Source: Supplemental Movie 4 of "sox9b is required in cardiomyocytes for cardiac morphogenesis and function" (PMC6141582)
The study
The authors ask what the transcription factor gene sox9b does in heart muscle cells. They made a truncated, dominant-negative form (dnsox9b) that keeps the DNA-binding domain but lacks the C-terminal transactivation domain, designed to block expression of sox9b target genes. The Gal4/UAS system drives it only in cardiomyocytes.

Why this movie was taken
It is one of three movies of dnsox9b larvae at 72 hours post fertilization (hpf); other movies show a dnsox9b embryo at 48 hpf and controls expressing only the red protein tRFP at 48 and 72 hpf. The larva here is Tg(myl7:Gal4VP16;UAS:dnsox9b-2A-tRFP). Single brightfield greyscale view, 20x magnification; no fluorescent marker is shown. Red printed labels name the ventricle (upper) and the atrium (lower). There is no printed clock or scale bar, and the frame interval and playback speed are not stated.

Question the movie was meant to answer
What do the heart chambers look like in this larva, how do they move during the heartbeat, and does blood move through them?

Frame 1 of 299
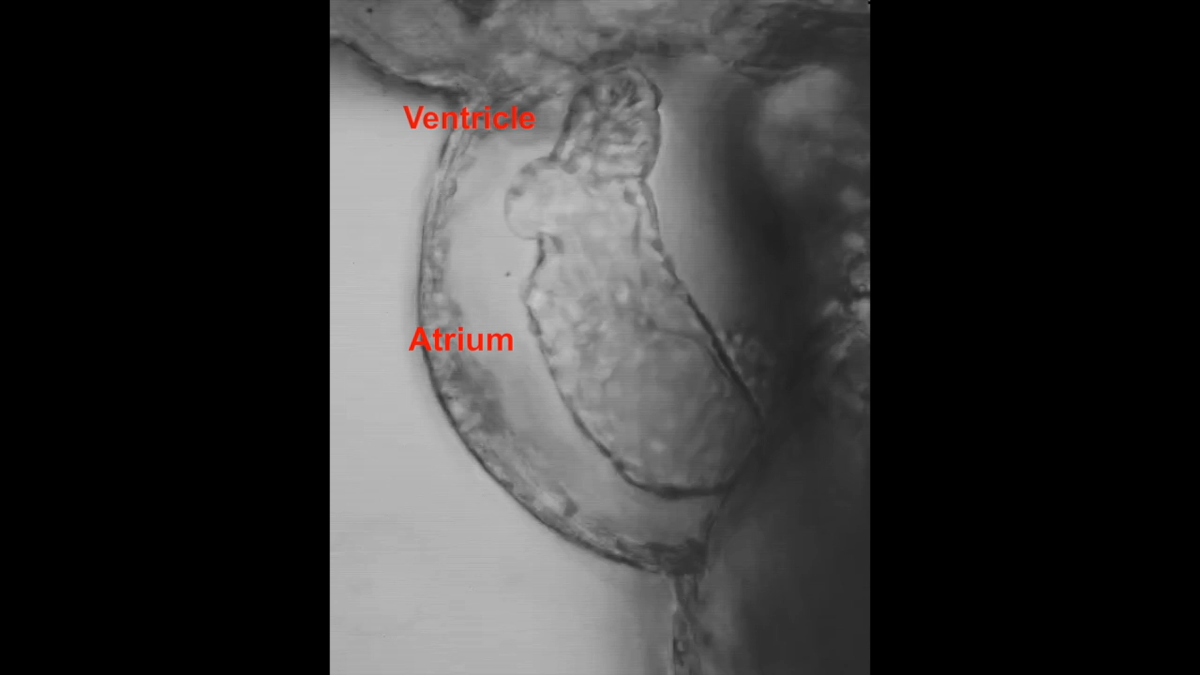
This larva's heart is a two-chambered pump inside a fluid-filled pericardial sac, next to the yolk. Normally, venous blood enters the atrium, whose contraction pushes it through the atrioventricular canal into the thicker-walled ventricle, which then ejects it through the outflow tract. In wild-type larvae at 72 hpf the heart has looped, so the chambers lie nearly side by side and the pericardial space is narrow. Here only the cardiomyocytes express dnsox9b, so the movie tests whether muscle cells need sox9b target genes to build and run the pump.

The heart already looks abnormal. The chambers remain strung out almost end to end, suggesting incomplete looping or later stretching. The ventricle is small and compact, while the atrium is a long, distended, thin-walled sac. Beside the atrioventricular junction the dark, beaded muscle wall of the atrium stops at a free edge, and only a thin, clear membrane bulges across the gap up to the ventricle. The authors describe a hole in this larva's atrium, and this break in the muscle is the best candidate; whether endocardium or some other thin layer forms the pouch cannot be told. Wide clear fluid separates the heart from the pericardial wall, indicating edema, which commonly accompanies poor cardiac output and may itself stretch the heart.

The mottled texture over the atrium could be pooled blood cells or the wall seen face-on. One frame cannot separate these, or show whether either chamber contracts or blood moves.

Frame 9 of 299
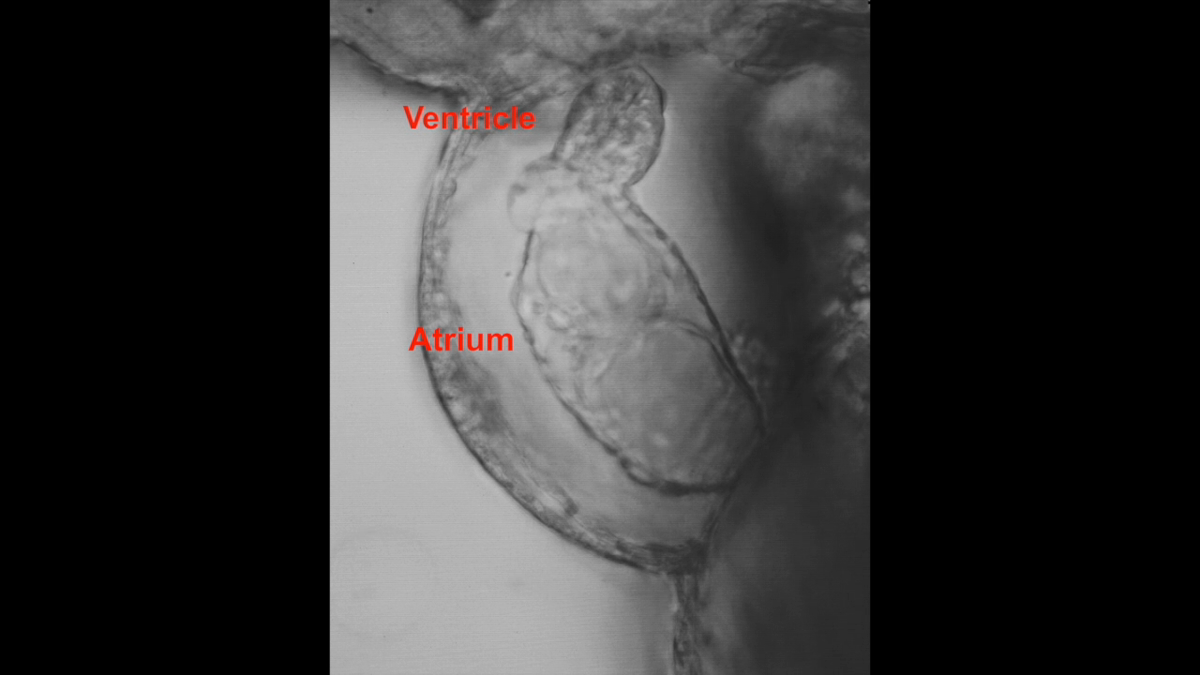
The heart is beating, and this interval looks like the changeover between chambers: the atrioventricular canal constricts while the canal half of the atrium relaxes and refills. The wide, straight-sided neck of the first frame narrows to a sharp notch below the ventricle, and the adjoining atrial walls swing outward on both sides. The venous half hardly moves, so atrial wall motion is regional; it is either already relaxed or not yet activated.

The ventricle becomes slightly wider and rounder. It is therefore relaxing, probably from a contraction already under way when the movie starts, and it shows no ejection in this interval. The side pouch stands out less as the muscle edge beside it moves outward; fluid displaced from it or the canal could be helping to refill the atrium, a backward flow the frames cannot prove.

As the canal half expands, a smooth inner outline appears inside its beaded outer wall. This is probably endocardium separated from myocardium by cardiac jelly, though a fold is possible. No blood cells can be followed through the canal, and the mottling largely stays with the atrium, favouring wall cells over circulating blood.

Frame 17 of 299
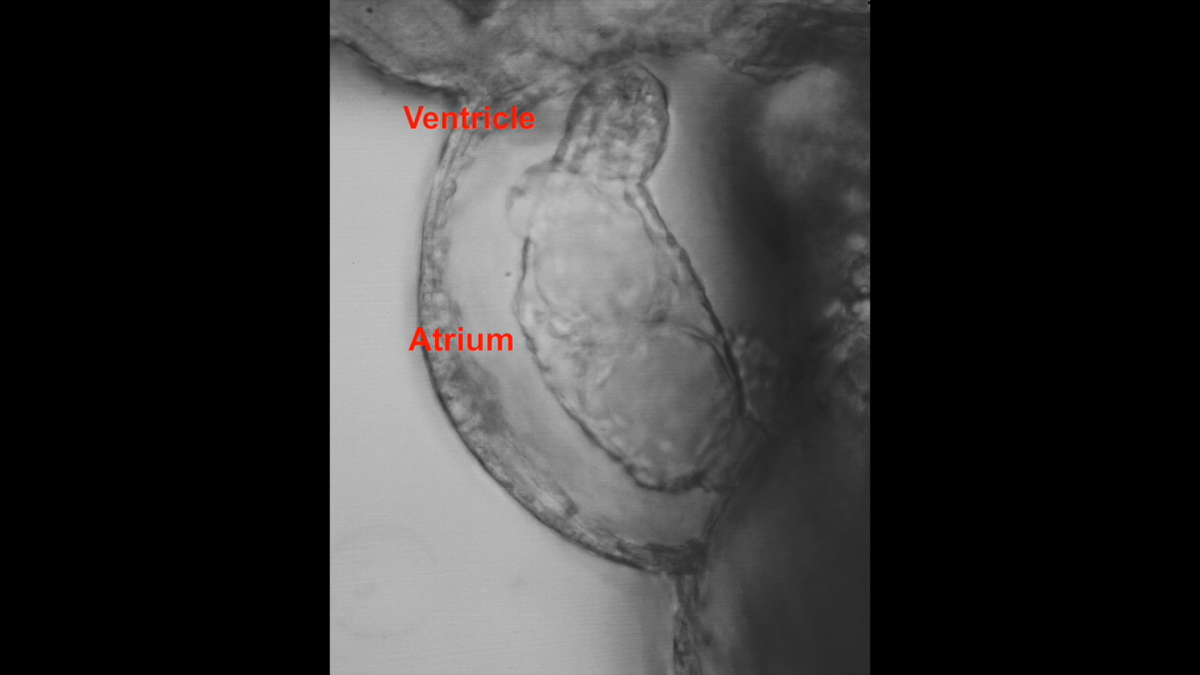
The atrium is now starting to contract from its venous end, and the junction with the ventricle is opening. The atrial wall beside the yolk draws inward and pulls away from the inflow region, while the opposite wall barely moves. At the same time, the atrioventricular neck widens and the ventricular base broadens, so the sharp notch opens out. This order fits the normal circuit, in which pacemaker cells at the venous pole trigger a wave that travels toward the ventricle.

The ventricle is probably still relaxing and being stretched by incoming fluid, but it widens mainly at its base and its body changes little, suggesting that only a small volume enters. It shows no full contraction in answer to the atrial squeeze that narrowed the canal. The pale atrial lumen now meets the ventricular base broadly, yet no blood cells can be followed across, so pressure or clear fluid may be transmitted without visible blood flow.

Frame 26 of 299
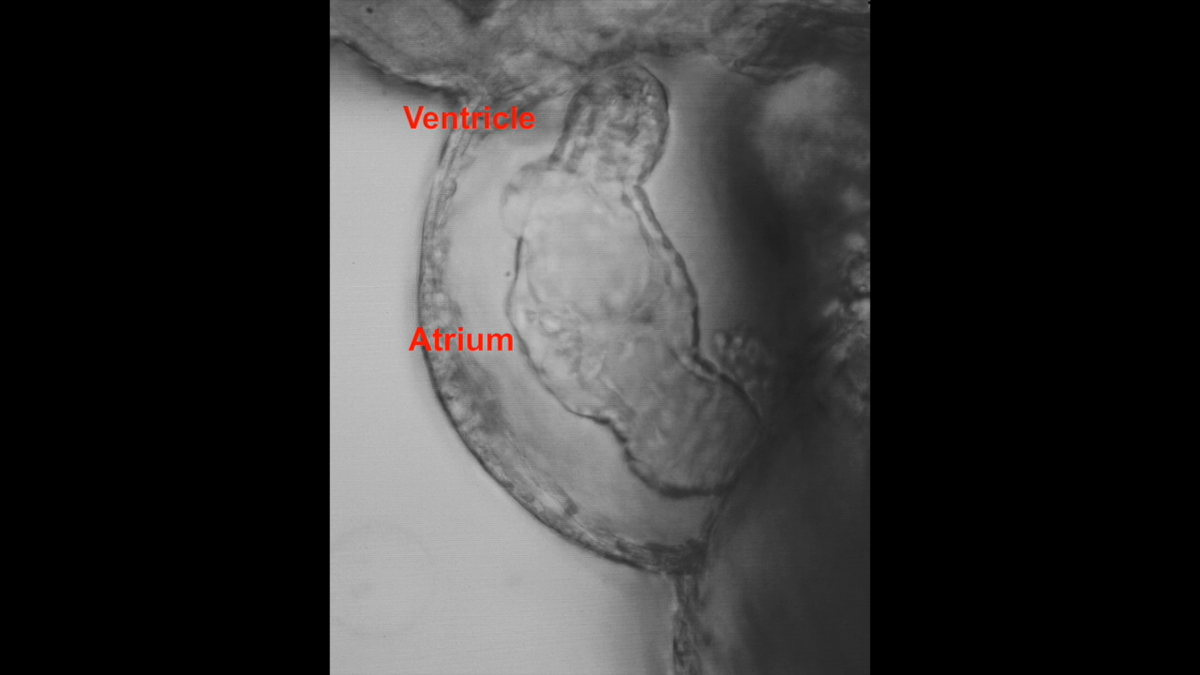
The atrial contraction now travels as a ring toward the ventricle, while the venous end widens again behind it. The yolk-side wall kinks inward first; the opposite wall, which had lagged, then indents, and both notches advance up the chamber, leaving a waist. This supports a wave started at the venous pole and passed from cardiomyocyte to cardiomyocyte, so these cells still conduct and shorten despite dnsox9b.

The smooth inner outline of the venous half shrinks and disappears as the ring passes, as expected if the lumen is being squeezed. Ahead of the ring the canal half shifts away from the yolk and carries the side pouch outward with it, so displaced fluid is probably pressing on compliant walls. The ventricle stays wide and relaxed, without contracting and with little further filling.

The waist stays open, so the widening inflow end could be refilling from the veins or receiving backflow. Round cells just outside the yolk-side wall, possibly pooled blood, stay in place, and I can follow none through the heart.

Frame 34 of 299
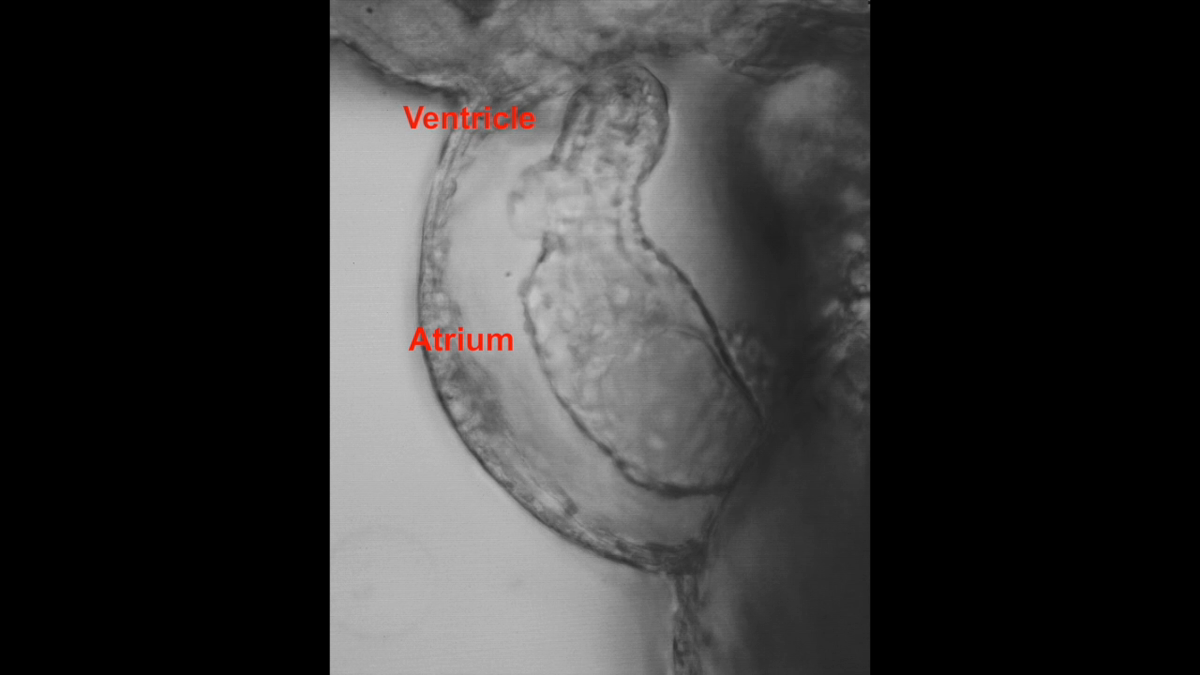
The contraction ring has reached the ventricular end of the atrium, yet the ventricle has not contracted since the previous atrial squeeze. After that squeeze it relaxed, stayed wide and still through the whole atrial rest, and is widest now as the new ring arrives. One atrial beat has therefore gone without a visible ventricular answer, as in a block at the atrioventricular canal, where conduction is normally slowed; failure of the ventricular muscle to respond is the alternative. Conduction within the atrium is sound: the venous notches smooth out first, then the yolk-side wall of the canal half swings inward, followed by the opposite wall below the side pouch.

Fluid handling looks poor. As the inner outline of the canal half collapses, a similar one grows in the venous half, probably the lumen reopening within endocardium. The already relaxed ventricle widens only a little. The muscle edge is drawn inward while the thin pouch bulges furthest beyond it, as expected if pressure pushes out a patch that lacks contracting muscle. Some fluid may also slip back through the open waist, although venous refilling could contribute. The round cells by the yolk stay outside the atrial wall, and no cells visibly enter the ventricle.

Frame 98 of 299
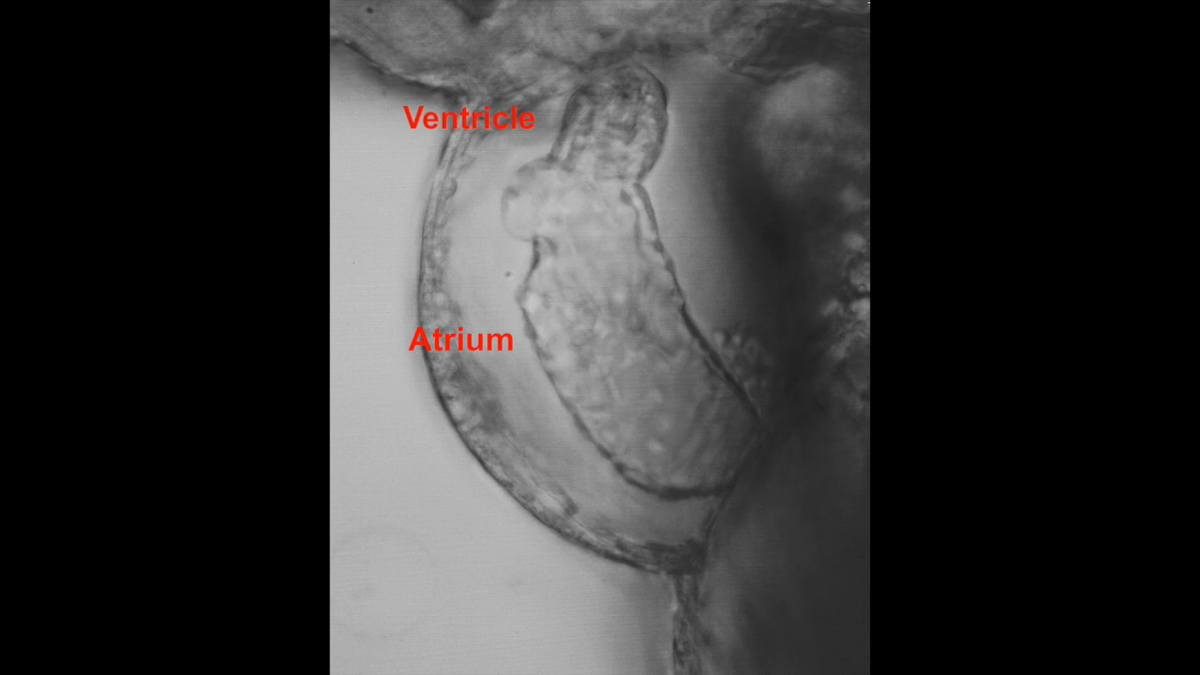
The ventricle now answers the atrium: two atrial waves each bring on a clear ventricular contraction, and a third wave is arriving. Atrial waves return every 32 to 34 frames, suggesting steady pacemaking. About a third of a cycle after each squeeze of the canal half, the ventricle's base and then its far wall draw in and its width falls by about 15%, a modest but real stroke. It stays narrow until the next atrial ring travels up and widens it. Beats now pass one for one across the canal, so the earlier missed beat was intermittent, and ventricular muscle expressing dnsox9b can contract. The current frame catches the third wave just before it pinches the canal region.

The canal half of the atrium balloons abruptly as the canal narrows, mostly before the ventricle shortens. It refilled to about the same width after the squeeze that the ventricle failed to answer, so this ballooning does not need backflow from the ventricle, though some remains possible.

In the pause, two rounded inner outlines lie within one smooth outer wall, fitting endocardium set off from myocardium. Edema persists, and the cells beside the yolk stay outside the atrium, with none traceable through the chambers, so beating still produces no visible blood-cell flow.

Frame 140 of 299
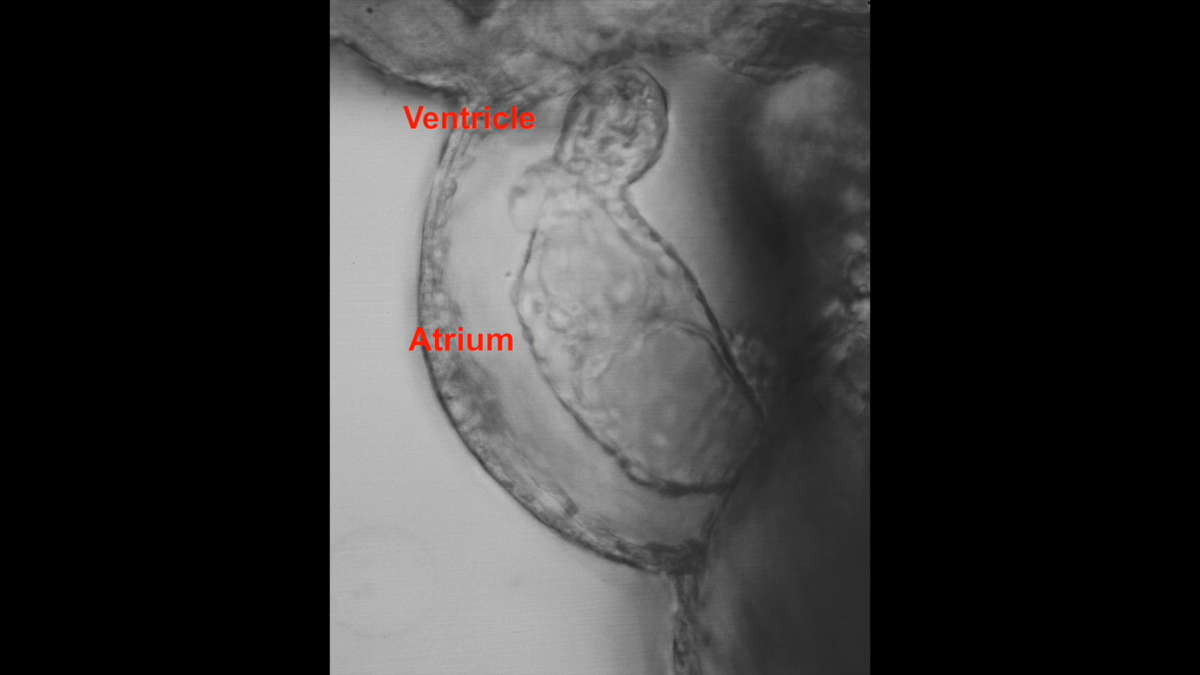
The heart completes a little more than one beat and returns to the same working state: atrial conduction is ordered and the ventricle again answers one for one. A contraction ring starts at the venous end and climbs to the canal, and the atrium is now relaxing again with the canal narrowed.

The ventricle is roundest just after the atrial wave reaches it, as now, and smallest just as the next wave begins. It therefore fills during the atrial squeeze and contracts after it. The canal half of the atrium regains nearly all its width while the ventricle is still wide, before the ventricle has narrowed halfway. Its refill is thus better explained by fluid from the venous side than by ventricular regurgitation, which the frames neither show nor exclude.

Two inner outlines reappear each time the atrium relaxes and meet at the same mid-atrial level, beside a strip of bright and dark cells and strands. The authors report clustered, pinched endocardial cells in this larva's atrium, which fits: the endocardium is probably gathered into a narrow waist inside a wider muscle tube. Both lumens look clear, with no blood cells traceable through them; the cells beside the yolk stay put, and the edema persists.

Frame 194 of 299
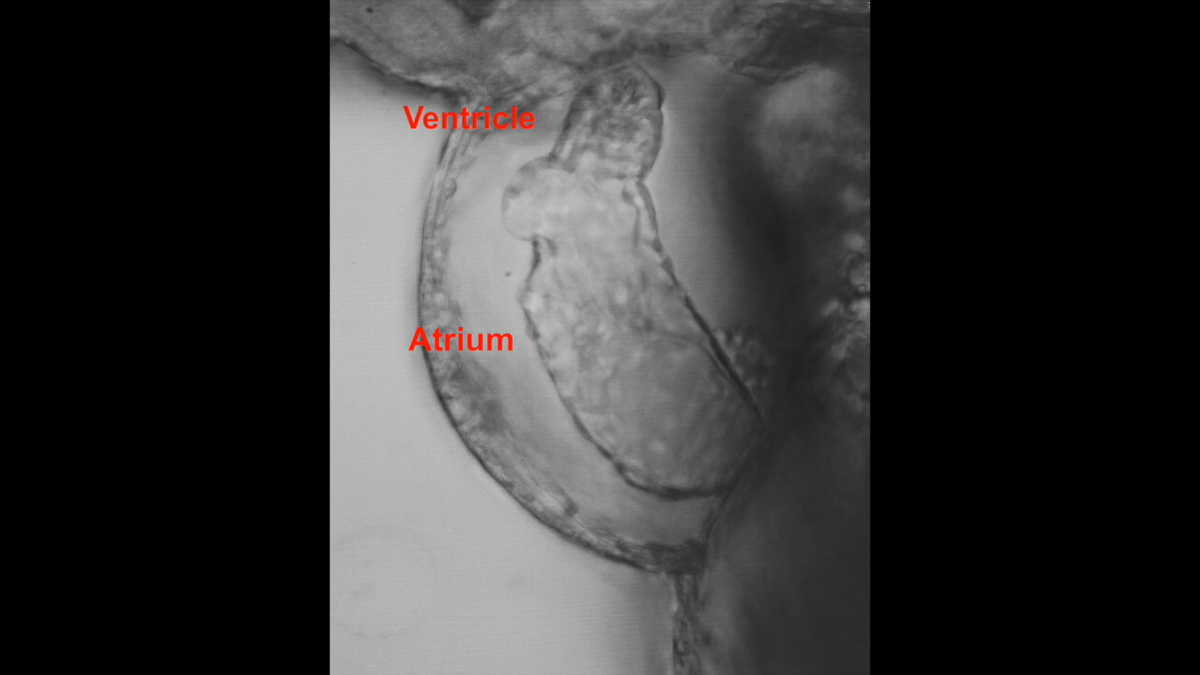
The heart runs through nearly two more beats, each atrial wave followed by a ventricular contraction: the atrial ring passes mid-atrium at an almost identical shape and level one cycle apart. The atrium beats slightly faster here, every 30 to 31 frames rather than 32 to 35, so pacing drifts a little. In the current frame the ring has reached the canal half while the venous end has already refilled.

The side pouch follows atrial pressure. It projects least beyond the muscle edge while the atrium rests and much further now, as the muscle around it is drawn in and its thin membrane is not. This supports a break in the muscle that gives way during the squeeze and so wastes part of the atrial stroke. The ventricle is still narrow but has begun to widen, so pouch and ventricle take up fluid together; it becomes round as the canal pinches shut.

After the preceding squeeze, the canal half had refilled before the ventricle shortened and while the venous half stayed wide. Fluid coming from or through the venous half can explain that refill, and ventricular backflow is not needed. Edema persists, and no blood cells can be followed through either chamber.

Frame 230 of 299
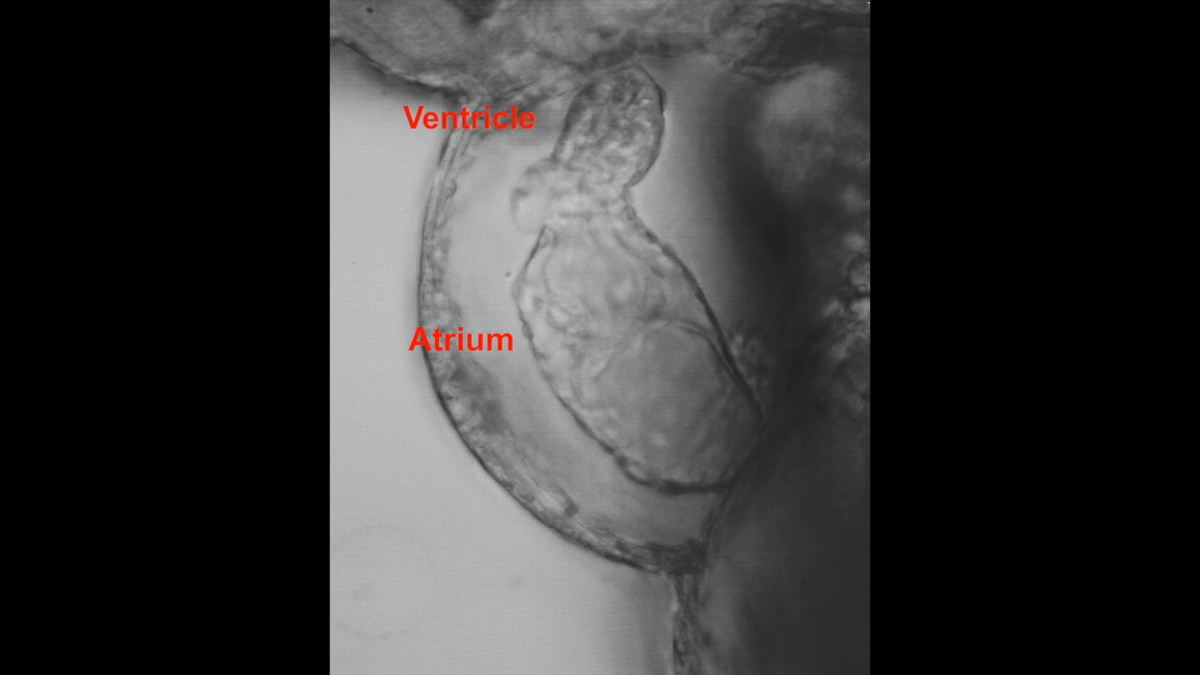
The heart runs through just over one beat, and the ventricle's answer to the atrium arrives later than in any earlier beat, although the atrium itself is pacing as fast as before. The atrial ring again starts at the venous end, pinches mid-atrium and reaches the canal in about half a cycle; the canal is now narrowed. Late ventricular contraction under a quick atrial rhythm suggests that conduction through the canal is being strained. The ventricle is also slower to refill: after earlier atrial squeezes it was already at full width by this point, but now it is still only partly widened.

The atrium works like two compartments in series. The venous half has already refilled while the canal half is still being squeezed, so part of the stroke may slosh between them instead of moving forward. The canal half refilled after the last squeeze before the ventricle drew in, again arguing that this fluid comes from the venous side.

The side pouch still bulges well beyond the drawn-in muscle edge with the canal narrowed, so its membrane behaves like a passive patch and shows no contraction of its own. Edema persists, and no blood cells can be traced through either chamber.

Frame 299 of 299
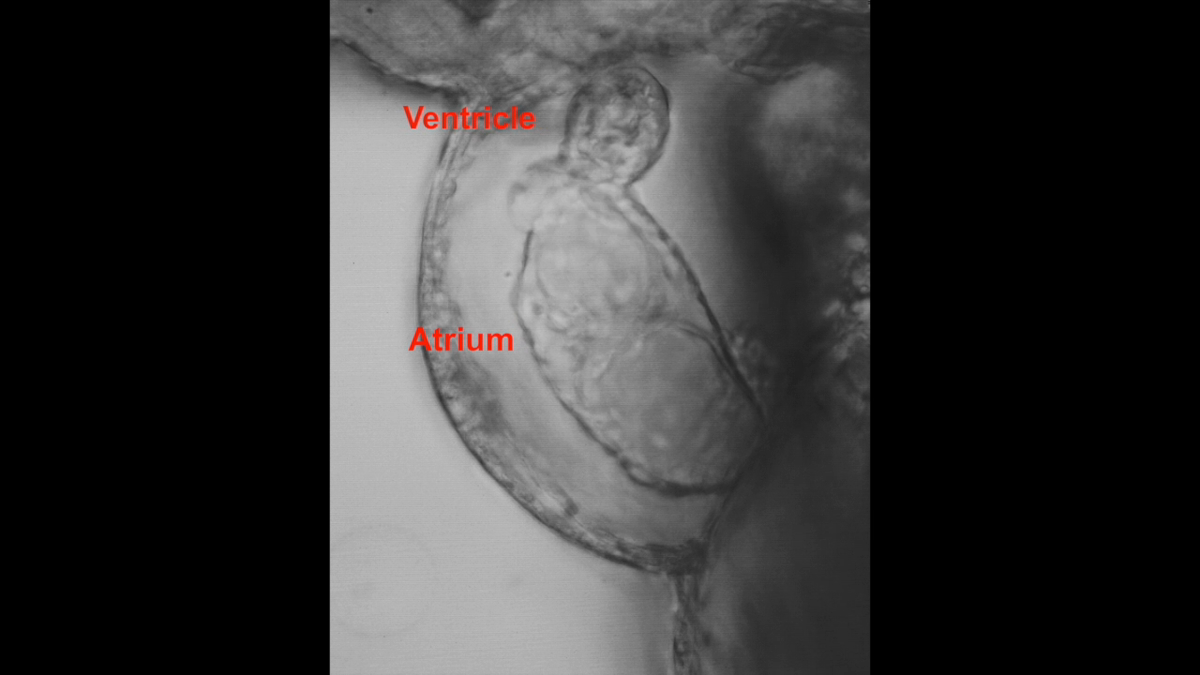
The ventricle misses another beat: after the atrial squeeze at the start of this interval it slowly relaxes and stays wide until the next ring arrives. It then contracts almost together with that ring's squeeze of the canal half, instead of about a third of a cycle later. Either rest let the impulse cross the canal faster, or a pacemaker beyond the atrium fired by itself; in other zebrafish larvae the canal has secondary pacemaker properties (PMC8558220). This looks like intermittent atrioventricular block, and contracting against the atrial squeeze must hinder filling. The atrium never falters: two more ordered waves cross it at slightly longer intervals of 33 to 34 frames. At the end the ventricle is wide again, too soon after the last wave to tell whether it will respond.

The missed beat also tests regurgitation. The canal half of the atrium refills and the canal reopens normally while the ventricle stays relaxed, so neither needs ventricular backflow. In the current frame the canal half has again largely refilled while the canal is pinched and the ventricle round.

The ventricle remains small, the chambers stay stretched in line, and edema persists. No blood cells can be followed through either chamber, and those by the yolk stay put, although clear fluid may still slosh. Whether poor contraction, abnormal conduction or abnormal shape came first cannot be told from this movie.

